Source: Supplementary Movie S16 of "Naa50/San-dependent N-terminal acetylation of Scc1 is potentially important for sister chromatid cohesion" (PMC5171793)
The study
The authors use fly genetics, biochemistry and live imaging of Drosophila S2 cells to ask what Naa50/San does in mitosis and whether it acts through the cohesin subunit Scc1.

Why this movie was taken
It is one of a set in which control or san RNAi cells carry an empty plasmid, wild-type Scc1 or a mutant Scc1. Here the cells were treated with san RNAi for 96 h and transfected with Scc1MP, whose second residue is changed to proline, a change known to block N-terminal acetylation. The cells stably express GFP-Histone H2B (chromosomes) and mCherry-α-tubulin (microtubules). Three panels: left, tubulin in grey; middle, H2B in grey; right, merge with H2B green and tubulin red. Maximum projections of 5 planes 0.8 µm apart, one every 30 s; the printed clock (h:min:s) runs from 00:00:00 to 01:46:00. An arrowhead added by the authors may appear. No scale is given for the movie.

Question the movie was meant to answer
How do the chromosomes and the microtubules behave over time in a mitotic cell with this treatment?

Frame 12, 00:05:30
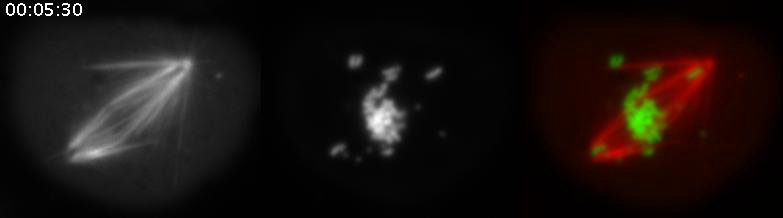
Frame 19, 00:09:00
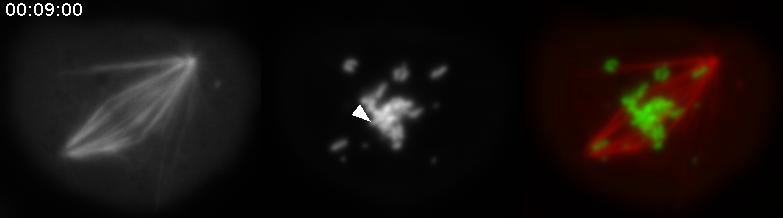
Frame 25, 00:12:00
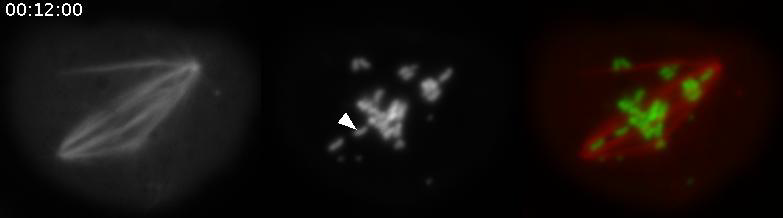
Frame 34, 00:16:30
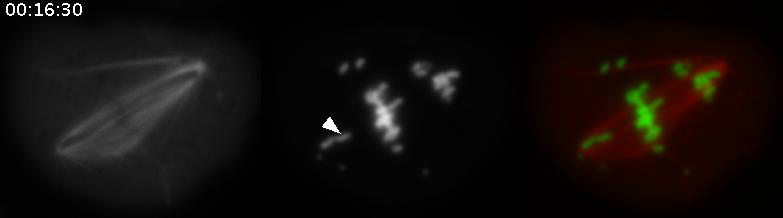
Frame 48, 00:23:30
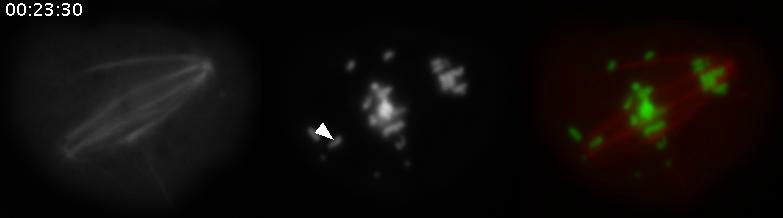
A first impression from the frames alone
A sister pair parts off the spindle, with fibres visible from only one pole. Seen: one two-lobed chromosome opens into parallel lobes, shows a gap by frame 31 and is two similar bodies by frame 34. No fibre from the broad pole is visible beside it. Known: cohesion fatigue needs sustained pulling from both poles. Inference: cohesion may have failed here without bipolar tension, which favours a primary cohesion defect over fatigue. Faint fibres could be missed, and the lobes are assumed to be sisters.

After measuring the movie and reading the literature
Off-spindle sister chromosomes part along one microtubule bundle
In a fly cell with weakened chromosome glue, one chromosome lying outside the main spindle splits into two equal halves along a single microtubule bundle, but that bundle also runs past its far side, so the movie cannot show that the halves parted without being pulled both ways.

The tests that would decide the reader's inference (kinetochore positions, microtubule polarity, sister separation without microtubules) cannot be run on these movies. What follows is one event in one cell, plus one repeat in five other movies.

The split is real. A small chromosome at the upper edge of the cell, outside the spindle body, starts as two touching lobes and opens at frames 31-34. Separation rises from 8 px at frame 30 to 17 px at frame 34 and 39 px by frame 47 (images). The halves hold equal histone signal, ratio 0.95-0.98, and a nearby vacuole does not move. They are most likely sisters.

The inference is weaker. No fibre from the broad pole is seen. But the bundle from the sharp pole does not stop at the chromosome. In 14 of 14 measured frames tubulin lies beyond the distal half, rising from 3.4 counts at frame 10 to 12.5 at frame 25 and still 6.0 at the split, against a control track near zero with SD 0.7-1.0. It is always weaker than the tubulin between the halves, which fits overgrowth from the sharp pole. Yet when the halves part, the distal one moves outward, away from the only visible pole, and only later does the proximal one travel poleward. Some outward force acted; its source is untested. So 'no visible fibre from the second pole' cannot be read as 'no opposing tension'.

The repeat counts against the one-pole reading. In S3 (san RNAi alone) an off-spindle pair parts at frames 298-299 into equal halves. There the bundle is 42-46 counts beyond the distal half but only 10-12 between the halves, and the distal half moves outward with it (images). That looks like a fibre of the distal sister pointing away from the pole. S15 shows bodies already apart; S12 and S6 do not resolve the event; control S13 has no off-spindle pair.

The paper already reports single chromatids in nearly all such cells and argues for a primary defect on other grounds, including reduced Scc1 on chromosomes after san RNAi. Fig. 7F appears to include this bundle without comment. Fatigue under pulling and disjunction after deep cohesin loss in flies are known. What is left as new is a close view of where, and along which bundle, one pair parts: a modest new case of a known kind.

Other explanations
1. Opposing pull through a far-side fibre (kinetochore-grown or stray microtubules toward the cortex). For: far-side bundle above control in 14 of 14 frames; outward move of the distal half; in S3 at f301 the bundle is 42-46 counts beyond the distal half against 10-12 between the halves, and the distal half moves outward (y 49.7 to 55.9) as the fibre's far end also advances. Against, in the main movie: far-side signal is always weaker than the proximal signal, and the bundle end advances from the sharp-pole side before the split, as overgrowth would. About 0.35. 
2. Earlier biorientation, then fatigue. For: the cell is already mitotic at frame 1, prior arrest unknown; fatigue is established in human cells. Against: the pair is off the spindle body from the first minutes and holds for 15 min. About 0.1. 
3. Two unrelated chromatids touching in projection. Against: they travel as one two-lobed body for at least 24 frames, with equal H2B. About 0.05. 
4. Drift, splice or display artefact: excluded for the split.

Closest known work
Nearest: PMC5171793 (source; opened by keyword): same treatment, single chromatids, conclusion of a primary cohesion defect. Left as new: one observed off-spindle parting, with its far-side bundle. 
PMC3149067 (opened by keyword): human cells; cohesion loss in long biorientation, promoted by microtubules pulling on kinetochores. Differs in organism, intact cohesin, bioriented chromosomes. 
PMC6168270 (opened by keyword): Drosophila; chromatids disjoin only after more than 80% cohesin loss, and isolated chromatids cycle through attachment and detachment. Differs in acute cleavage in metaphase. 
PMC5951908 (abstract only): weakened cohesion in CENP-A S7A cells appears only under tension. 
PMC9323100 (abstract only): kinetochore-driven microtubule growth in Drosophila, which makes a far-side fibre plausible. 
Searches for parting on one-pole attachment gave no match by title or abstract; a limited search.

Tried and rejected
First tracker jumped to another chromosome after f11 and a component tracker failed; both discarded, including a check's pole distances. The seeded two-Gaussian fit agrees with the images. Free ridge traces at f7, 13, 19 and 33 failed and were replaced by a fixed guide line with a control track. Bundle-end positions below x=30 are threshold noise. An earlier draft counted S3 as support for the best explanation; measuring it showed that its fibre geometry favours rival 1, so probabilities were lowered. Not possible with these data: kinetochore positions, microtubule polarity, a no-microtubule control.

